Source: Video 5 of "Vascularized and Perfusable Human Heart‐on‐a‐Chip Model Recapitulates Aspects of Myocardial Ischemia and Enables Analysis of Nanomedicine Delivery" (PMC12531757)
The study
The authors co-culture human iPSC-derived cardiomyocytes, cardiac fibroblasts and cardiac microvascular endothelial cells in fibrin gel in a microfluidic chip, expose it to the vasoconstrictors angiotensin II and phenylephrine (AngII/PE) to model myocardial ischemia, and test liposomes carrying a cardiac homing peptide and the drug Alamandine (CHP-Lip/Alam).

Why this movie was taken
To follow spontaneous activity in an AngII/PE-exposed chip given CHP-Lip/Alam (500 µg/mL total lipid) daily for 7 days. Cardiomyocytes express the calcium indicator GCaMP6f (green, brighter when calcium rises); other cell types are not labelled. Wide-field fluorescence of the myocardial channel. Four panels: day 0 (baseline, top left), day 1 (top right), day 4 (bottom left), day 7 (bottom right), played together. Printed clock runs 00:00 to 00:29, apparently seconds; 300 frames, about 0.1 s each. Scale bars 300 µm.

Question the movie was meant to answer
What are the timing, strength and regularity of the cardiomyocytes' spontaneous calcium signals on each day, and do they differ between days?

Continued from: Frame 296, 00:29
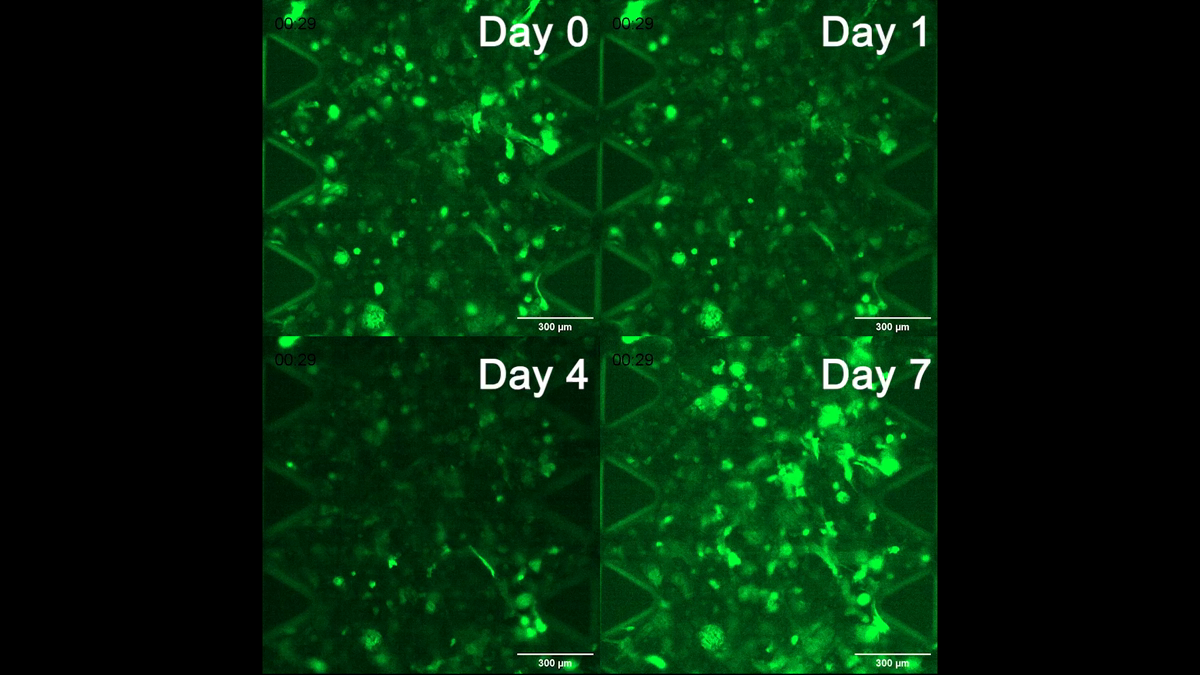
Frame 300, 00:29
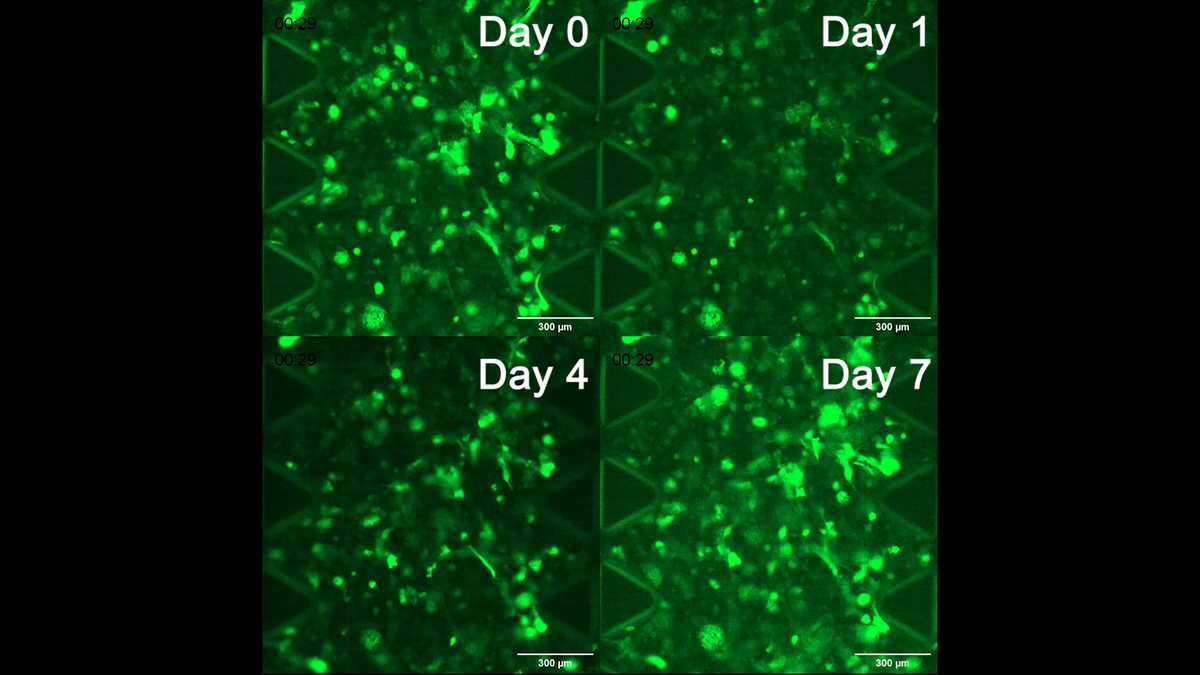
The cardiomyocyte network completes most of its sixth beat on days 0 and 4. On day 4 calcium rises from the elongated cell and lower-right cells into the central cluster and upper-right tissue, then the upper left, within about 0.4 s. The left-hand post cells, among the leaders of the early beats, now brighten after the lower cells, which supports a handover to a lower pacemaker or entry point. On day 0 excitation travels the opposite way, through the central cluster to the elongated cell, the lower-right post cells and finally the thin lower process, again among the last to fire.

On day 7 the left-hand post cells join late while the lowest tissue already starts clearing calcium. On day 1 the upper granular cluster and several scattered cells near the left-hand and upper posts brighten, without recruiting their neighbours, as expected of weakly coupled, self-pacing cells. The recording ends before day 1's sixth beat, so its last interval cannot be measured.

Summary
Cardiomyocytes in the gel fire spontaneous action potentials, probably passed through gap junctions. GCaMP6f brightens as calcium enters and is released from stores, then dims as the cells clear it. On days 0, 4 and 7 the network begins beats near 1, 6.5, 12, 18, 23.5 and 29 s. Day 1 begins near 1, 7.2, 13, 18.7 and 24.4 s and is still resting at the end. Each wave crosses most of the field in about 0.5 to 1 s, roughly 1 to 2 mm/s, and calcium falls over 2 to 3 s.

Routes differ. On day 0 the left-hand post cells and upper-left tissue lead. Day 7 starts low throughout. Day 1 switches to a lower start from its second beat. Day 4 starts from two places, and its lower focus overtakes the left-hand one. Many cells and clusters keep their own rhythms, some twice as fast as the network, without starting a spreading wave.

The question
Largely answered for timing. Mean intervals are 5.6, 5.8, 5.8 and 5.5 s on days 0, 1, 4 and 7, about 10 to 11 beats per minute, and no network beat is skipped. Intervals vary by about 5% on day 0, 3% on day 1 and 1% on days 4 and 7, so regularity is kept and perhaps improves, though four intervals per day are few. Day 1's long first interval belongs to the left-hand and upper tissue; its lower tissue keeps 5.7 to 5.8 s throughout.

Strength is less certain. The field brightens by a similar amount over rest on every day. Day 4 is dim and day 7 bright at rest as well as at peak, and so are their cell-free posts, so display or exposure contributes. The brightest clusters clip at their peaks. Day 1 transients last longest, with a half-decay near 1.8 s against 1.5 s.

The movie alone cannot show that treatment preserved the rhythm. Of the paper's two similar movies, one chip keeps intervals of 5 to 6.5 s to day 7, while the other slows from about 5 to 9 s and its regions fire at separate times. If the slowing chip is the untreated AngII/PE one, preserved rhythm here would fit protection, but the files do not say which is which, and the second chip was already uneven on day 0.

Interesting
1. The leading site changes while the rate hardly does. On day 4 the left-hand cells cycle at about 5.9 s and the lower cells at about 5.75 s, so the faster focus gains the lead. Competing pacemakers fit this well, though entry from outside the field is possible. Wider voltage mapping and local optogenetic silencing of the leading cells would test it.

2. The fastest cells do not set the beat. The lower granular cluster fires every 2.6 to 3.1 s and a central cell every 3.2 to 3.9 s, yet the network ignores them. The day 7 lower-left group runs at 6.1 s, slipping from 1.2 to 3.6 s behind the network. Weak coupling is the likely reason. In other cardiomyocyte clusters, too, the shared interval was longer than that of most isolated single cells [PMC8178324]. Blocking gap junctions or ryanodine receptors and staining connexin-43 would test it.

3. More tissue may join the network with time: about 7 in 10 active areas follow every beat on days 0 and 1, and about 8 in 10 on days 4 and 7. Cells near the upper left post run freely on days 0 and 1 but follow the network on days 4 and 7. Growing coupling could explain this, with or without treatment. Confidence is moderate, from one field. Repeat in more chips with and without liposomes.

4. Waves are far slower than the roughly 50 mm/s reported for stem-cell-derived cardiomyocyte cultures [PMC9031673], and calcium recovers slowly. Sparse coupling, possibly bridged by fibroblasts, and immature SERCA activity could explain this. Confidence is moderate for the values if the clock is real time, low for the mechanism. Test with faster imaging, altered fibroblast number and SERCA overexpression or partial inhibition.

